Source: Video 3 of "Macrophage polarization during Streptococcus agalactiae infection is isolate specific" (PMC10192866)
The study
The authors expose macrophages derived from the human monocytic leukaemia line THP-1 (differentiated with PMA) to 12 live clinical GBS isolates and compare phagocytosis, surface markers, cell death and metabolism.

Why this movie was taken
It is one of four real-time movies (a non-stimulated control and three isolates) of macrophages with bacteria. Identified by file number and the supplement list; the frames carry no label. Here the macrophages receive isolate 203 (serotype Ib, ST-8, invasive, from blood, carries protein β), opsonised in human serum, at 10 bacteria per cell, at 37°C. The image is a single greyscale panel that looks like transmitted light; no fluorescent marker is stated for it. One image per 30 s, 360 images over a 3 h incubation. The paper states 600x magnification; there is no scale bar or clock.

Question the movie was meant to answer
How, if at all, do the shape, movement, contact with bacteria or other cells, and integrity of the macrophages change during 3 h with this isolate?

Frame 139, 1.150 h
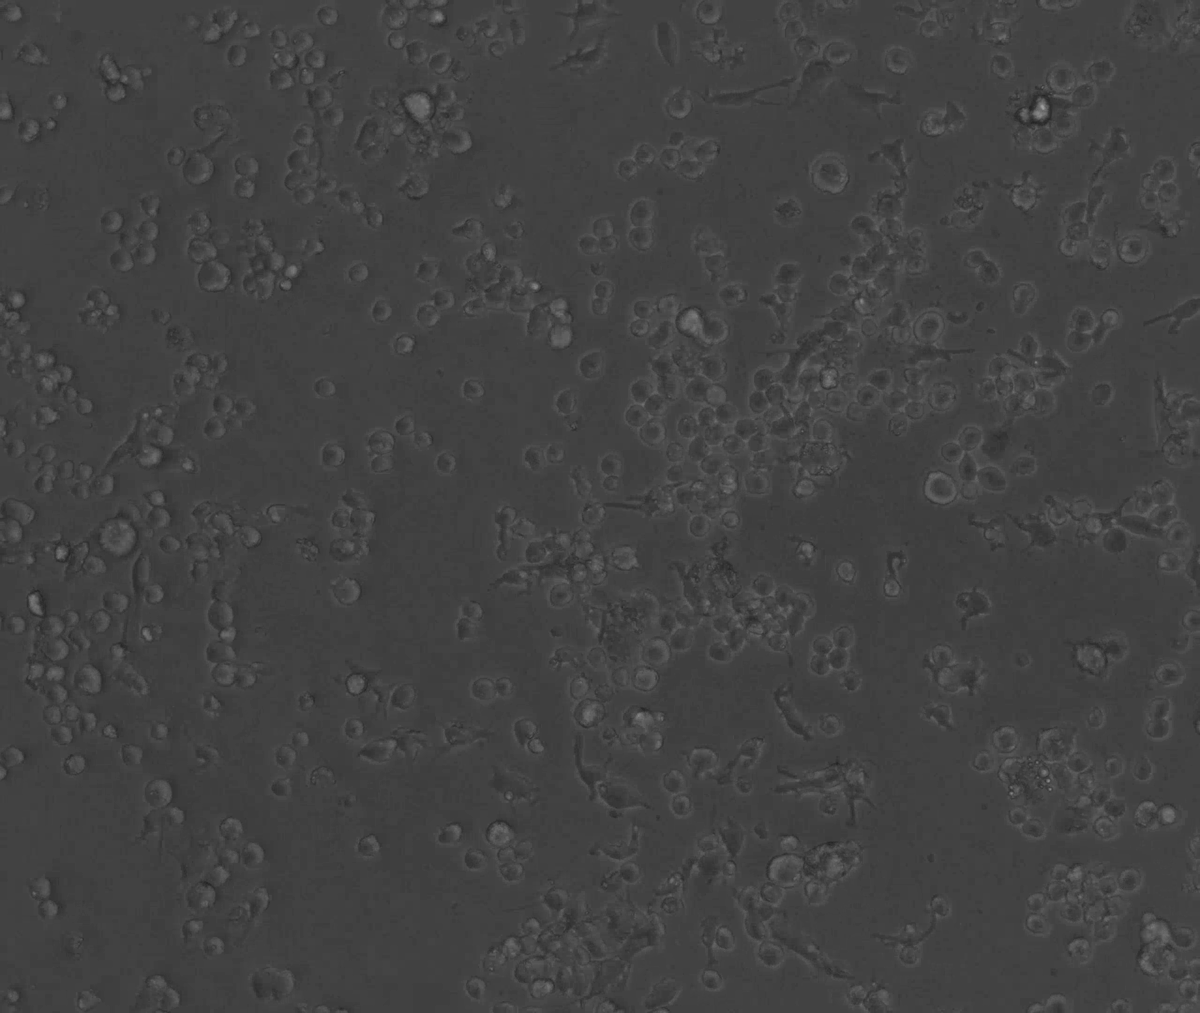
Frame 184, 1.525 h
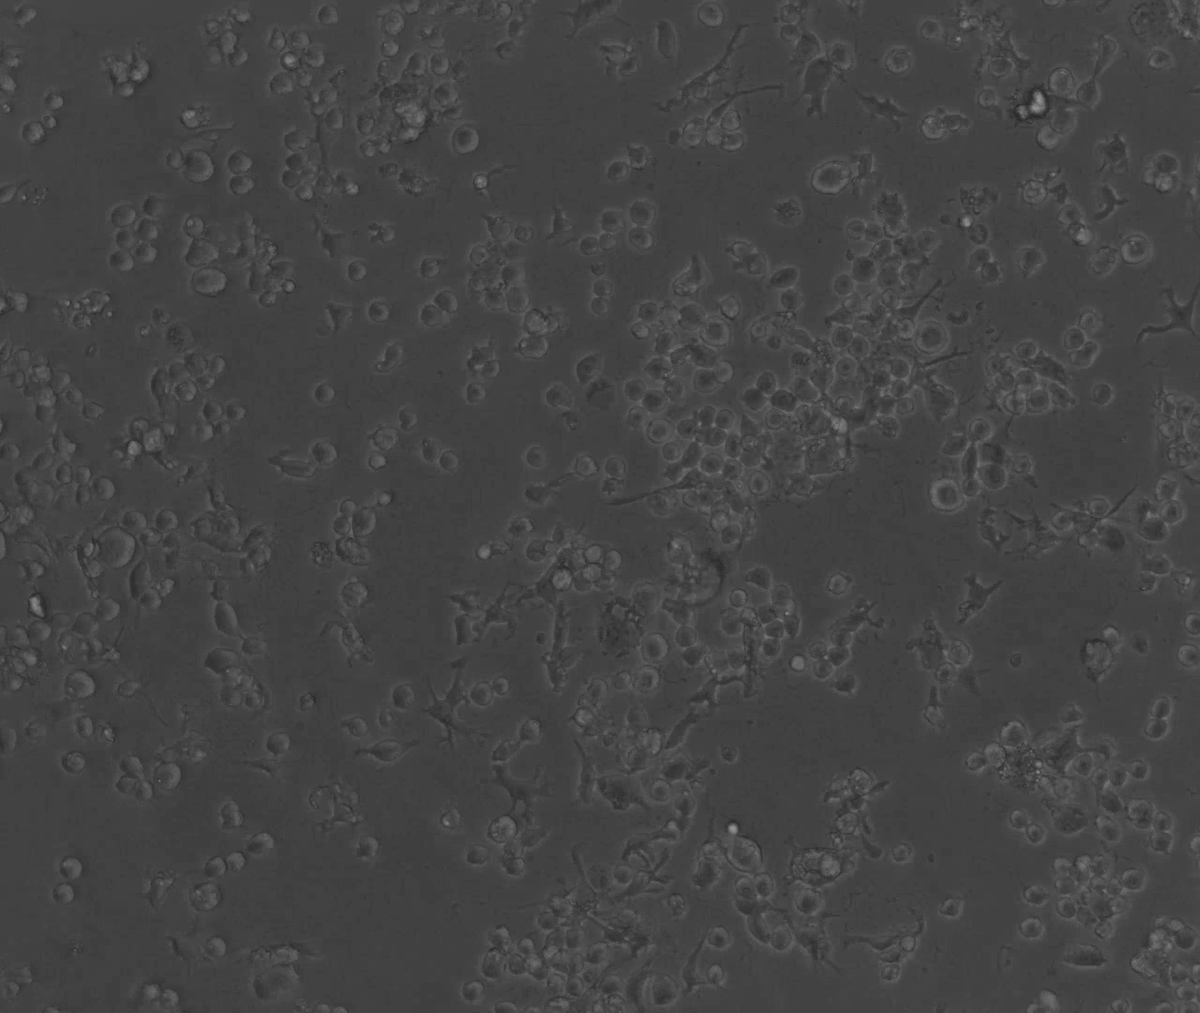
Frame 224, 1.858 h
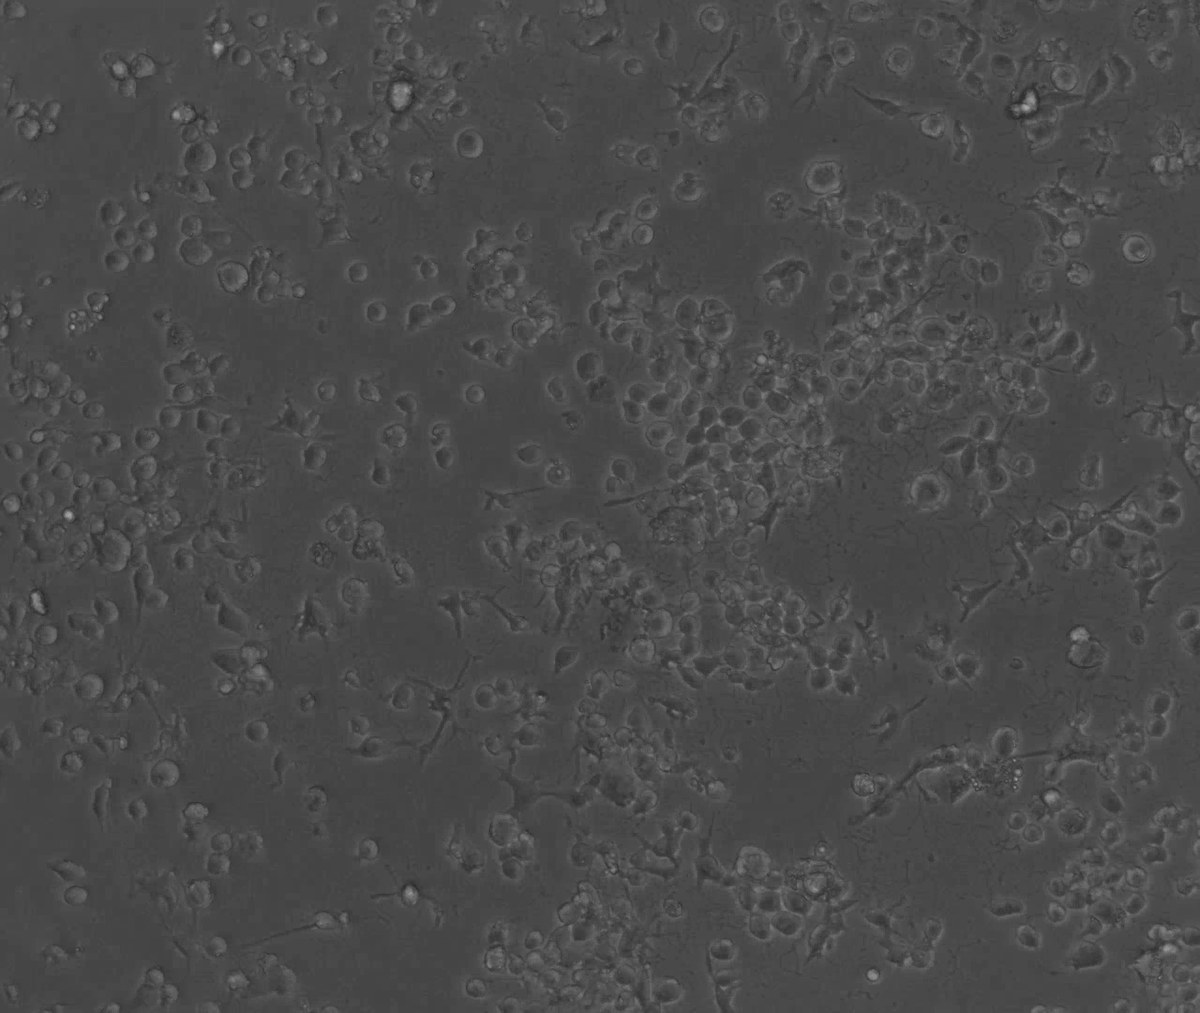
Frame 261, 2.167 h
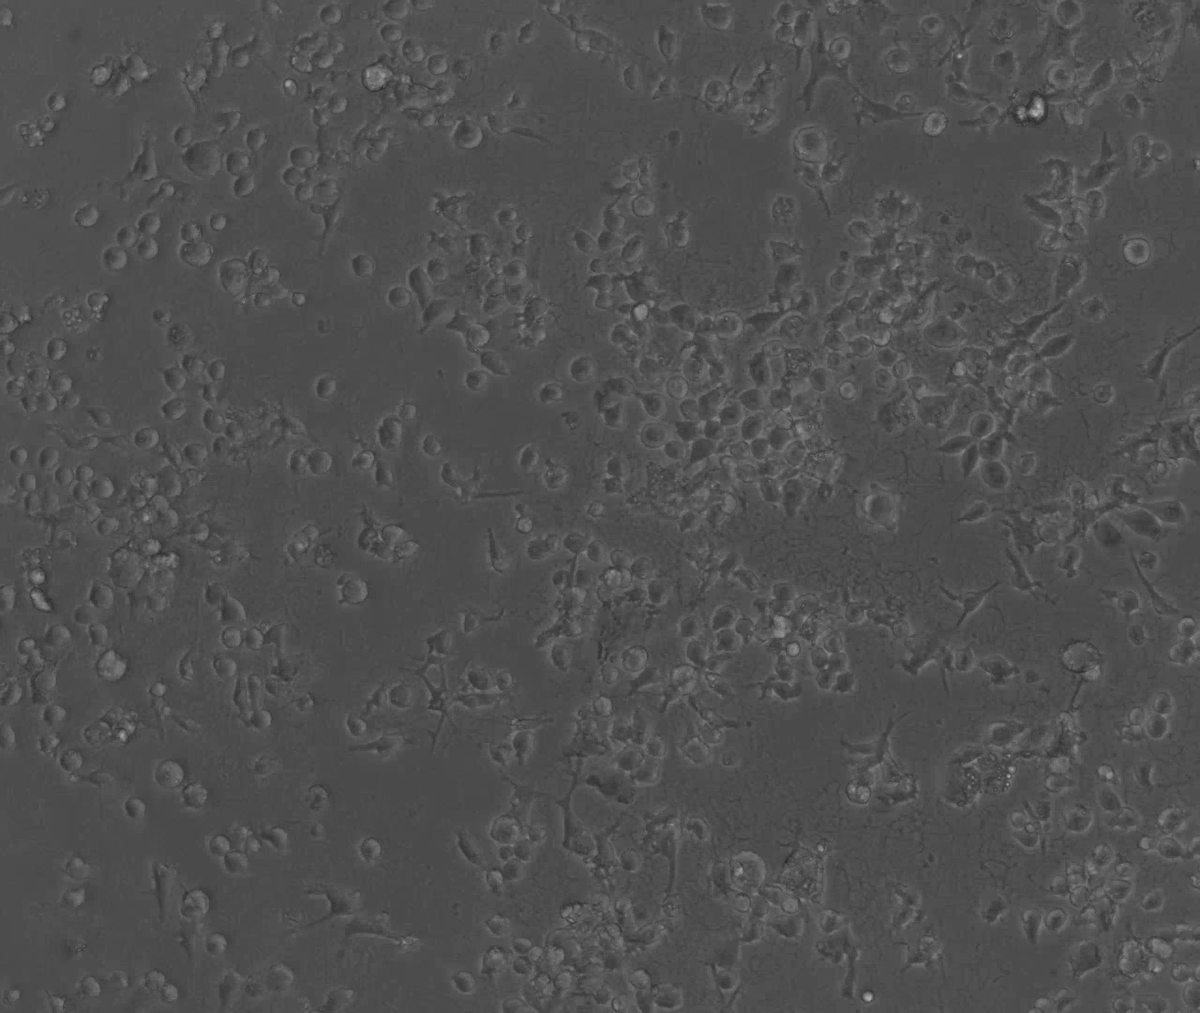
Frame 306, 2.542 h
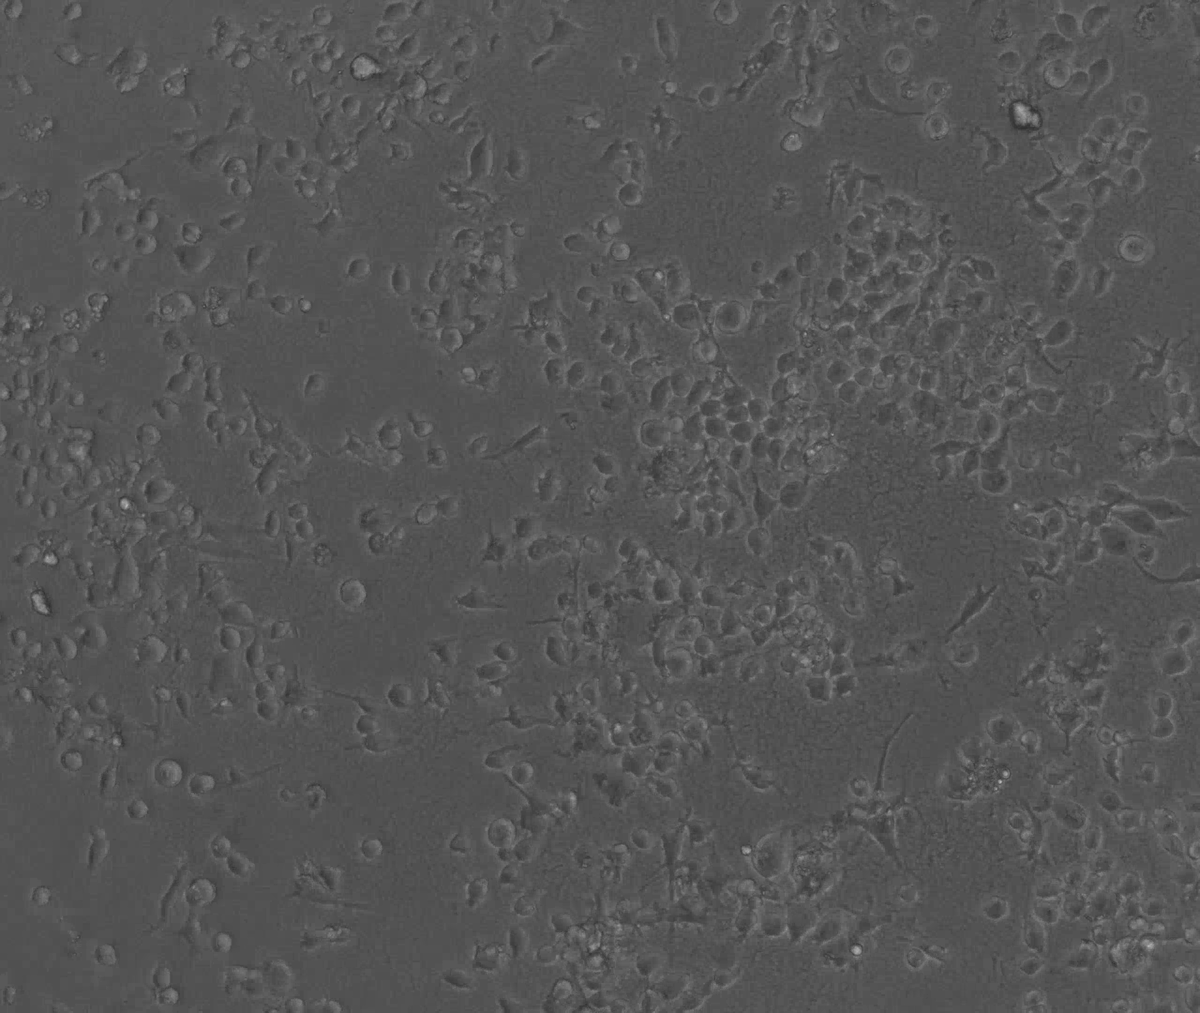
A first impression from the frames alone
A rounded macrophage leaves its group and crosses the gap on a slow, persistent path while the bacterial mesh thickens. Seen: one large bright-rimmed cell belongs to the small group early on. It stands apart from its neighbours by about 0.94 h and stays ring-like for about an hour. From about 1.55 h to 2.9 h it shifts gradually, first toward the central cluster and then toward the lower cluster, by roughly four of its own diameters in total. A spread star-shaped cell nearby stays in place, so stage drift does not explain the path. During the journey the cell goes from smooth to ruffled to crescent and back to round. Earlier notes described parts of this but not one continuous itinerary from departure to arrival. Established: leukocytes can migrate in a rounded, weakly adhesive amoeboid mode. Inference: the slow, turning path fits active low-adhesion migration better than fluid carrying the cell, and the ruffling could be triggered by contact with bacterial chains. Slow rolling, or pulling through thin contacts, remains possible.

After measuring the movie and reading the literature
Round macrophage waits, then crosses a gap
One large round macrophage really does leave its neighbours and move about four cell widths across an open gap while bacteria fill the field; it changes shape and ruffles as it goes, which looks more like ordinary stop-and-go crawling than a special rounded, weakly attached mode, though that mode is not ruled out.

What could not be shown comes first. The mode of movement and the trigger of the ruffling are untested: there is no actin, adhesion or bacterial label, and this is one cell in one movie. My own test of whether the cell's front points where it goes was inconclusive. Outer roughness lay forward in 16 of 17 samples during the ruffled stretch but only 7 of 15 in the next, and no stretch beat its time-shifted null.

What is seen is solid. A large bright-rimmed macrophage begins at the lower-left of the petal-like group and can be followed through the movie. It comes away from the petals at about 0.92 h, wanders out and back, and sits beside a small round neighbour until about 1.63 h, so it was not alone for the whole hour. It then sets off. From 1.55 to 2.9 h it shifts 151 pixels, about 4.3 diameters, left and then down. Its displacement exponent rises from 1.21 to 1.81.

Simple artefacts fail. The image drifts about one pixel. The petals, star cell and a distant pair stay within 10-12 pixels while this cell travels about 130. Mesh patches that could be matched stay essentially in place over two minutes, while the cell moves several pixels; most patches could not be matched.

The shape changes are real: small protrusions at 212-216, ruffles by 248-266, a crescent open to the left at 268-278, round, crescent again, and round on arrival. Together with the fixed surroundings this makes active movement likely. Ordinary intermittent crawling is my preferred mode, at about 65%. Rounded low-adhesion migration, the first reader's favourite, keeps about 22%, because the first leg is near-round.

I also looked for a cleared wake and for denser bacteria ahead; neither held up. Round cells that wait and then move are not special to this isolate: Video 2 has one weaker example and the uninfected control another. None was verified in Video 4. Automatic travel distances were not higher in this movie than in the control, though the trackers hop in clusters. The cell's own trip was the longest in a check.

The paper already states that infected macrophages 'began to migrate around the surface'; figures 1, 4 and 7 add nothing on motion. The nearest paper opened shows macrophages crossing gaps with a lamellipodium (PMC10427406). What is left is the measured path of one cell: genuine, ordinary in kind, and low in interest.

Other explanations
(1) Rounded low-adhesion amoeboid migration, about 22%. For: near-round outline for roughly 196-246, brief re-rounding at 282-286, no forward roughness at 283-312. Against: long ruffled and crescent phases. Needs adhesion or actin imaging, which cannot be run here.
(2) Pulled by a strand or another cell, about 8%. A thin strand lies behind the cell near 228-240, and a strand links it to lower cells at about 304-312. No steady tether ahead was seen at 200-286.
(3) Carried by fluid or mesh, about 4%. Mesh patches matched over 4 frames shifted on average 0.1 px in total, and 46% stayed within about 1 px, against 13% for a 40-frame gap used as a chance-like comparison; the cell moves roughly 4-6 px in 4 frames. Only 29% of patches matched. An imposed shift was recovered exactly. A 1-frame shift of up to about 0.36 px/frame in y appeared in a check but did not grow with lag.
(4) Stage drift or identity swap, below 1%.
(5) Ruffling triggered by bacterial chains: untested as a cause. Mesh texture rose across the gap at the same time, one cell, one coincidence.

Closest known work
PMC10192866 (source, opened in parts): same movie, migration stated in general; no track or mode.
PMC10427406 (opened in passages), the nearest in kind: macrophages cross nonadhesive gaps with a lamellipodium and uropod, leading edge about 0.7-0.9 µm/min. Same: gap crossing by a macrophage. Differs: patterned substrate, no bacteria.
PMC5715939 (opened in passages): J774.1 macrophages tracked among Candida and slower in biofilm; differs in microbe and in using population velocity.
Abstract only: PMC10110959 (dendritic cells switch between slow and persistent modes), PMC4342038 (macrophage motility with elongation and ruffles), PMC6815039 (THP-1 with corynebacteria, time-lapse of lysis), PMC10635396 (THP-1 monocytes, amoeboid in confining channels).
Left as new: only the measured itinerary of this one cell among growing GBS chains.

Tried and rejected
Bacteria-free wake: suggested by the texture map at 245-265, not supported. Front exceeded rear in 16 of 25 samples (means 1.86 and 1.89) and the low values near (938,496) were matched off-track at (960,560).
Movement toward denser bacteria: same measurement, not supported.
Infected-versus-control difference in round-cell travel: not shown. Upper-quartile net movement over 58 min was 24, 33, 31 and 37 px for Videos 3, 1, 2 and 4, so if anything lower in this movie; 3, 5, 6 and 4 tracks exceeded 50 px. The comparison is weak: tracks hop in clusters and optics differ. That tracker did not retain the target cell; the one in a check did (129 px; next largest 87 px, an identity hop).
Front-rear polarity test: inside its null. A check returned no output.

